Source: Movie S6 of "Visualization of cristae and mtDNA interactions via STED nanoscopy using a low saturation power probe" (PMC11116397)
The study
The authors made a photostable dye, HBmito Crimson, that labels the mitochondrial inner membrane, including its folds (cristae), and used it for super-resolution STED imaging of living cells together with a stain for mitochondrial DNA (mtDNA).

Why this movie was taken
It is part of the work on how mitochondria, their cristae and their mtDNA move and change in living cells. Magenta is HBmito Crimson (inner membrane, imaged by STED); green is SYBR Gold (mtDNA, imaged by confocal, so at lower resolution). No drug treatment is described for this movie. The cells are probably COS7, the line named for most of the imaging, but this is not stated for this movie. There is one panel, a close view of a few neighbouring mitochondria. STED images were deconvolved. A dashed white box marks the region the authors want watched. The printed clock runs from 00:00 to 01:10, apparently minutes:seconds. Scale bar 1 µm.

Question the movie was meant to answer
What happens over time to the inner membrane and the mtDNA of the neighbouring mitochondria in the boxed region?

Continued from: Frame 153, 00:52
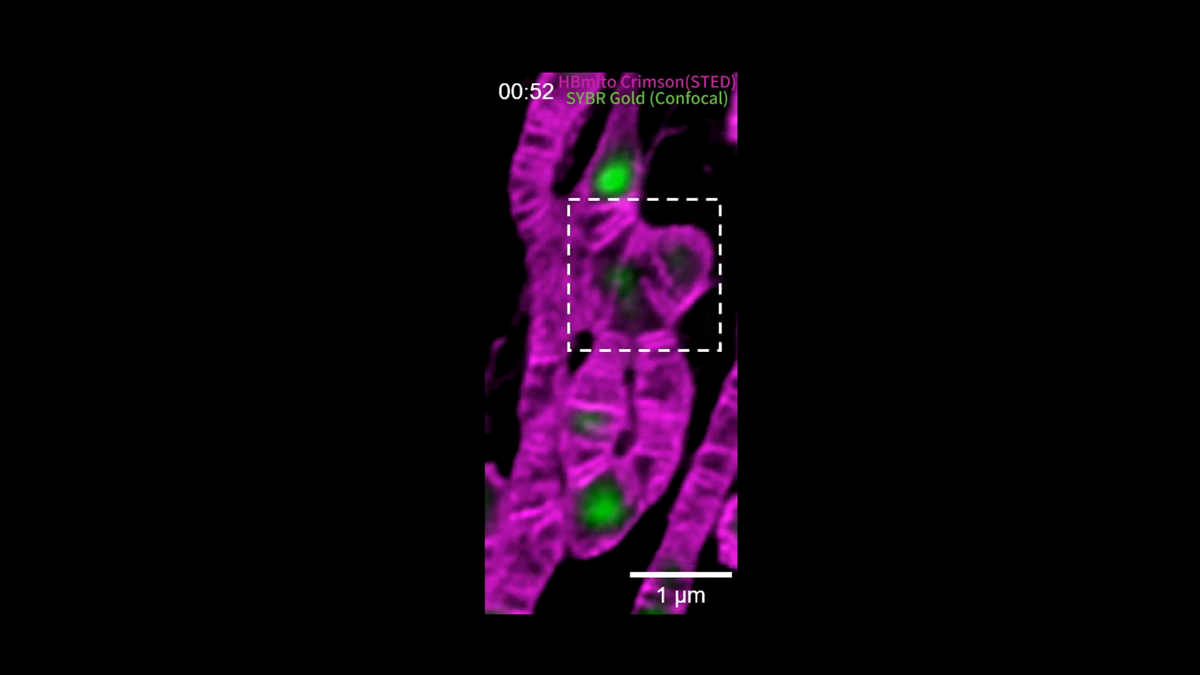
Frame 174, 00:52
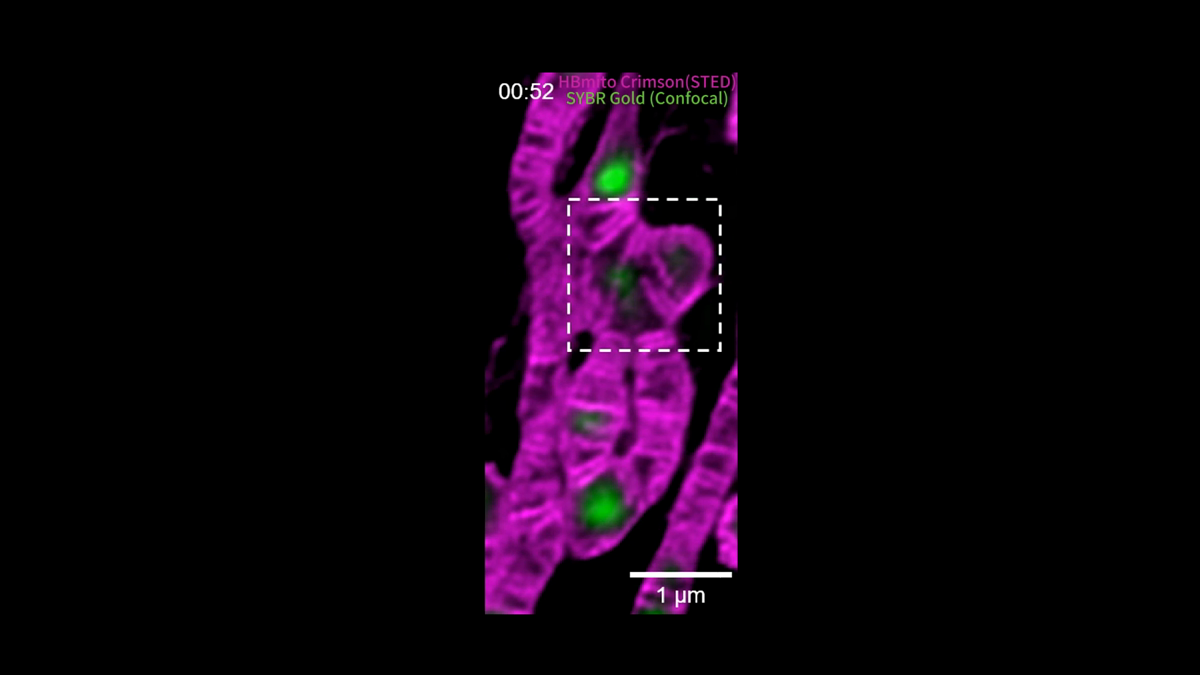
The mitochondria have not visibly changed, because the clock still reads 00:52 and this is the same time point. It cannot show whether the apparent junction in the box lasts, or whether the mtDNA within it will mix.

The two arms do reveal what the junction would mean for the organelle's shape. They already appear continuous at the bend, so a second connection in the box would close the loop into a ring around a slit of cytosol, seen as the unlabelled seam that widens just above the bend. Such a fusion would join two parts of one mitochondrion and bring together mtDNA it already holds, rather than mixing two organelles. Arched inner membrane caps both lower arms beneath the shared pocket, however. These arches are probably cristae that leave narrow matrix passages, but complete septa would keep the pocket separate from the tubes below.

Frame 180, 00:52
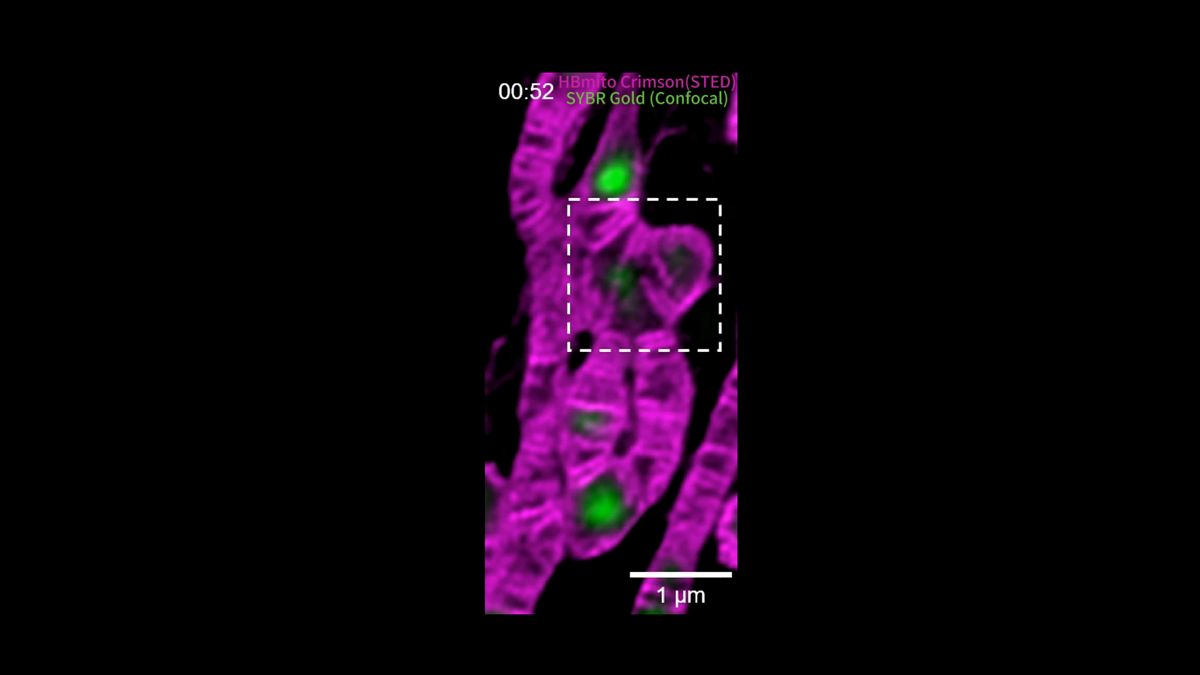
The mitochondria have not visibly changed: the clock still reads 00:52 and this is the same time point. It adds no evidence on whether the apparent junction lasts.

The inner membrane bordering the shared pocket does refine the picture. At the pocket's upper edge, a short stretch still runs down between the first arm and the buckled tip and stops beside the mtDNA. If the arms have fused, this stub could be what remains of the two boundary membranes around the opening, or a crista formed from them.

On the tip's side, a thick oblique fold reaches in from the kink and appears to end inside the pocket, perhaps leaving a narrow matrix passage past its inner end. The tip's nucleoid stays behind this fold and its neighbouring cristae, so even with a shared matrix its mtDNA would probably mix slowly.

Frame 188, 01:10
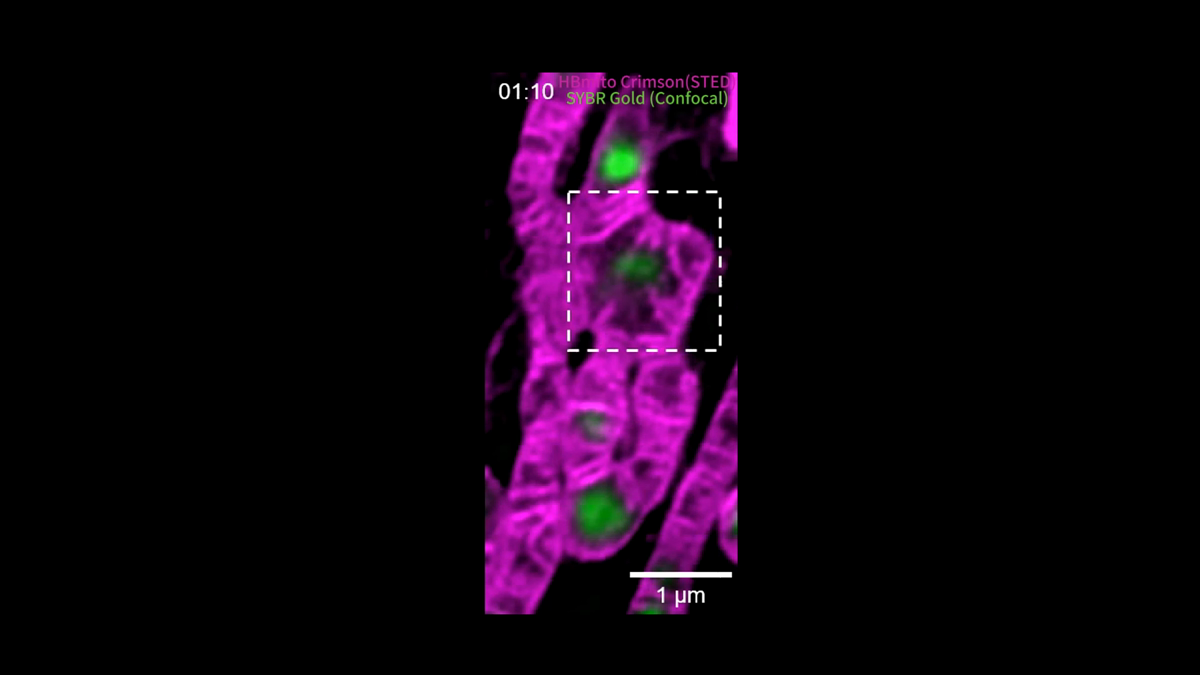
The two arms now look fused into one wide chamber, and their mtDNA has gathered near its centre. The inner-membrane stub beside the mtDNA and the thick fold from the kink have largely broken up or retracted, leaving a crista-poor matrix roughly 0.7-0.9 µm across. The outer side of the kink has straightened into a smooth shared contour, as expected when joined membranes relax. This makes overlap less likely, though the seam below persists, so the junction is still local.

The SYBR Gold streak is now a short bar about 0.45 µm long lying across the chamber, about 0.2 µm closer to the tip, while the tip's small chamber has lost its signal. The bar's total signal is nearly twice that of the former streak and at least matches all three earlier spots, while nucleoids farther down brightened by less than a tenth. The tip's nucleoid has therefore probably joined the other two, so my expectation that its mtDNA would mix slowly may be wrong, although a change of focus could contribute. Clustering need not mean the DNA itself has merged.

Above, the first arm's extension has broadened around its nucleoid, which moved another 0.15 µm outward, away from the fusion site, with stacked cristae still between them. The thin side strand is now stronger and reaches toward a mitochondrion at the edge of the field, but the frame does not show whether they join.

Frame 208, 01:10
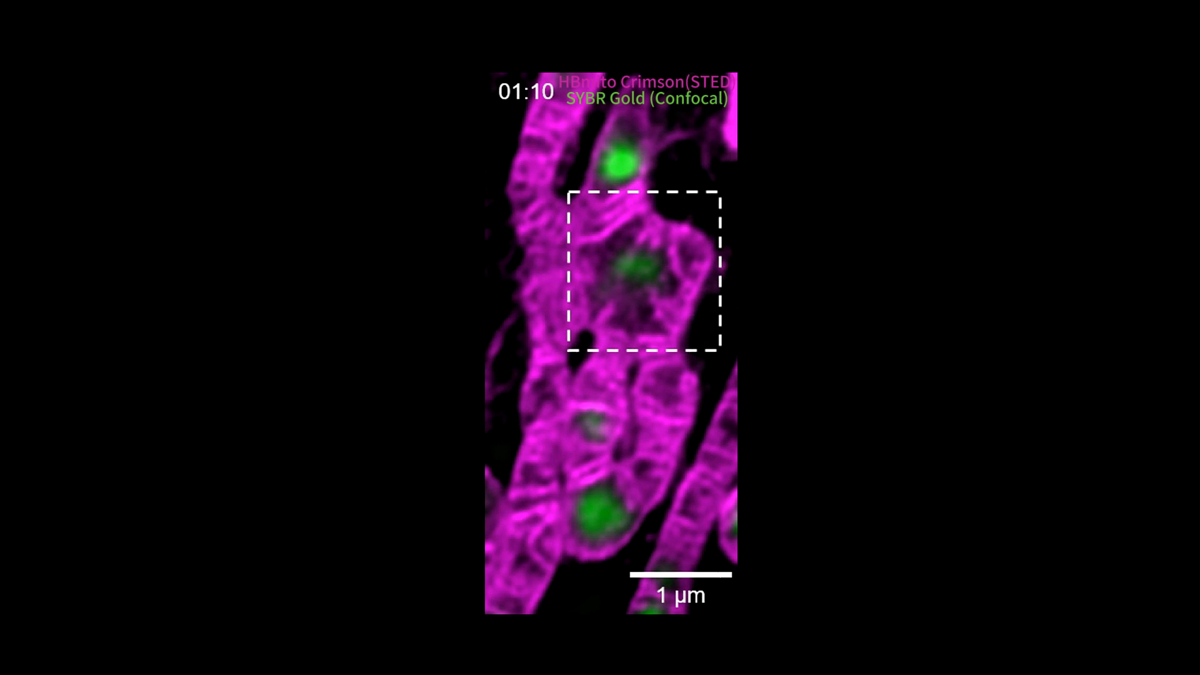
The mitochondria have not visibly changed: the clock still reads 01:10 and this is the same time point, so how long the fused-looking chamber or its clustered mtDNA lasts remains unknown.

The inner membrane around the tip does bear on where that mtDNA came from. A curved fold almost encloses the tip's small, SYBR Gold-free chamber, separating it from the clustered mtDNA. If the tip's nucleoid joined the cluster, it probably passed before this fold took its present position, or through an opening outside the focal plane. The cluster is bright enough to hold all three nucleoids, but confocal blur hides how many it contains, and brightness alone cannot count them.

Farther down, the first arm's lower nucleoid and the large mtDNA region at the bend remain bounded by cristae. They have shifted since the start by only about 0.15 and 0.3 µm, the latter with the bend itself. The loss of cristae and regrouping of mtDNA are therefore concentrated at the contact, which suits local fusion better than a general collapse of cristae.

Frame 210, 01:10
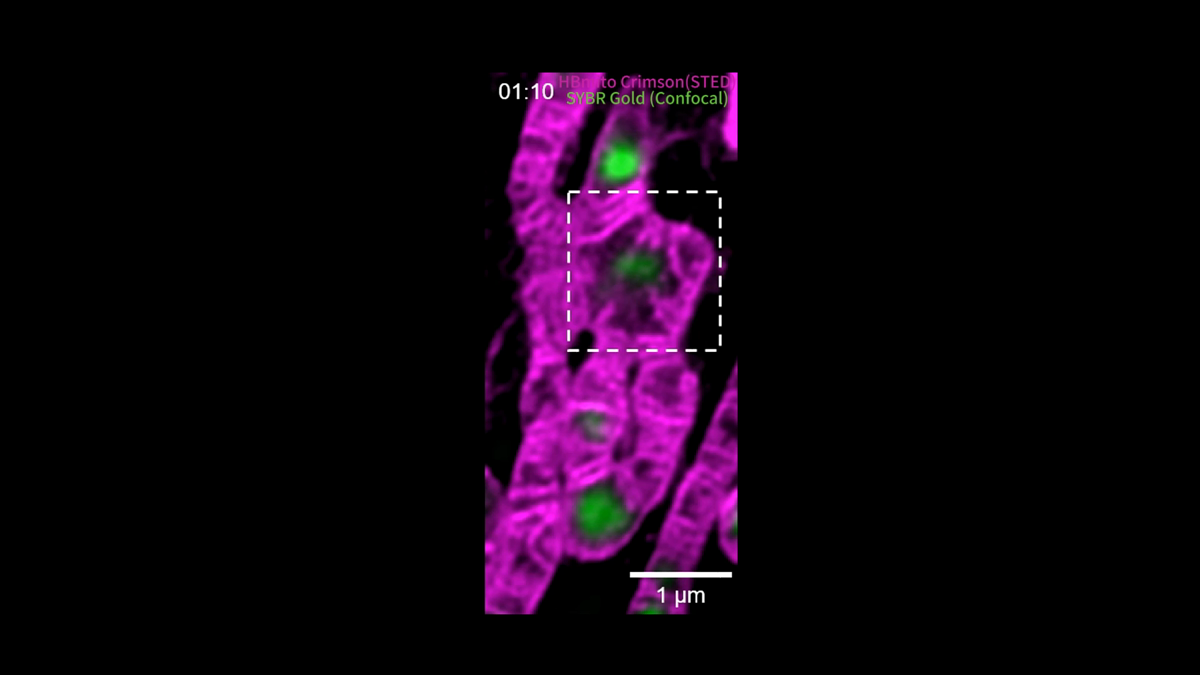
The mitochondria have not visibly changed: the clock still reads 01:10 and this is the same time point, so the stability of the fused-looking chamber stays untested.

The chamber's interior does qualify how empty of cristae it is. Faint, diffuse HBmito Crimson signal fills the part beside the long neighbour, while the darkest matrix lies below the mtDNA spot. Cristae lying flat, or moving during the scan, would blur into such haze, so some folds may have reoriented rather than disappeared. The mtDNA occupies only part of the cleared space, with a weak SYBR Gold tail toward the first arm. That tail could be a nucleoid not fully gathered into the cluster, or one out of focus.

No sharp boundary membrane separates this hazy side from the long neighbour, although the unlabelled gap just below still parts the tubes. A further junction there is possible, but overlap in depth explains it equally well.

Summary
Mitochondria make ATP on folded inner membranes, while nucleoids of mtDNA sit in matrix between the folds. Fusion lets membranes and contents mix. At 00:00, HBmito Crimson shows stacked cristae, and SYBR Gold marks mtDNA in crista-poor pockets. Two arms that appear to join at a bend are pressed together in the box. By 00:17 one arm has retreated about 0.3 µm and buckled against the other, carrying two nucleoids, with inner membrane still between the arms' mtDNA pockets. At 00:35 that membrane is short and broken, one nucleoid has moved about 0.3 µm to straddle the contact, and the bend below has shifted about 0.2 µm. By 00:52 the pockets look continuous. By 01:10 they form a crista-poor chamber 0.7-0.9 µm across with one bar of mtDNA signal, while the tip's small chamber has lost its signal. The seam below persists, so any junction is local. From 00:52 the first arm's round end has become an extension at least 0.9 µm long, its bright nucleoid moving outward. OPA1 and mitofusins probably drive the joining, but neither is labelled.

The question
The movie answers partly. In the box, the inner membranes of the two arms go from separate at 00:17, through a broken boundary at 00:35, to an apparently shared compartment at 00:52 and 01:10. Cristae there tilt, shorten and clear, while those below mostly remain. The mtDNA near the contact shifts at 00:35, forms a streak at 00:52 and a single bar at 01:10. That bar holds nearly twice the streak's signal, enough for all three nucleoids, while distant nucleoids barely brighten. Local fusion with nucleoid clustering is the best reading. The authors describe two parallel mitochondria fusing, with inner-membrane remodelling followed by mtDNA transmission. Here the first mtDNA shift and the broken membrane appear in the same frame, so the 17-second gaps hide which came first. Fusion is not proven, because the outer membrane is unlabelled and overlap in depth remains possible. Focus changes also leave the number of nucleoids uncertain.

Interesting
First, the arms may be two parts of one mitochondrion, so their fusion would close a ring rather than mix two organelles. The authors treat them as two mitochondria, and the bend is seen in one plane only, so I am only moderately sure. Photoactivating a matrix marker in one arm, with outer-membrane labelling and 3D imaging, would test continuity and fusion.

Second, both arms carried a nucleoid beside the contact before the boundary broke, and the authors report mtDNA beside another fusion site. ER contacts could mark both, since nucleoids (PMC7478960) and fusion machinery (PMC9725753) have each been placed there in other work. A few events could be chance, so confidence is low. Many fusions should be scored with ER labelled and compared with randomly placed contacts.

Third, cristae cleared where mtDNA gathered. Remodelling may open matrix that lets nucleoids meet; in MICOS mutants without lamellar cristae, nucleoids aggregate (PMC11385563). Light or dye damage could also disrupt cristae, as some dyes make mitochondria swell under STED (PMC9907107). I am fairly sure of the clearing, unsure of its cause. Lower light doses, a TFAM tag instead of SYBR Gold, faster imaging and altered OPA1 or MICOS would help separate these.

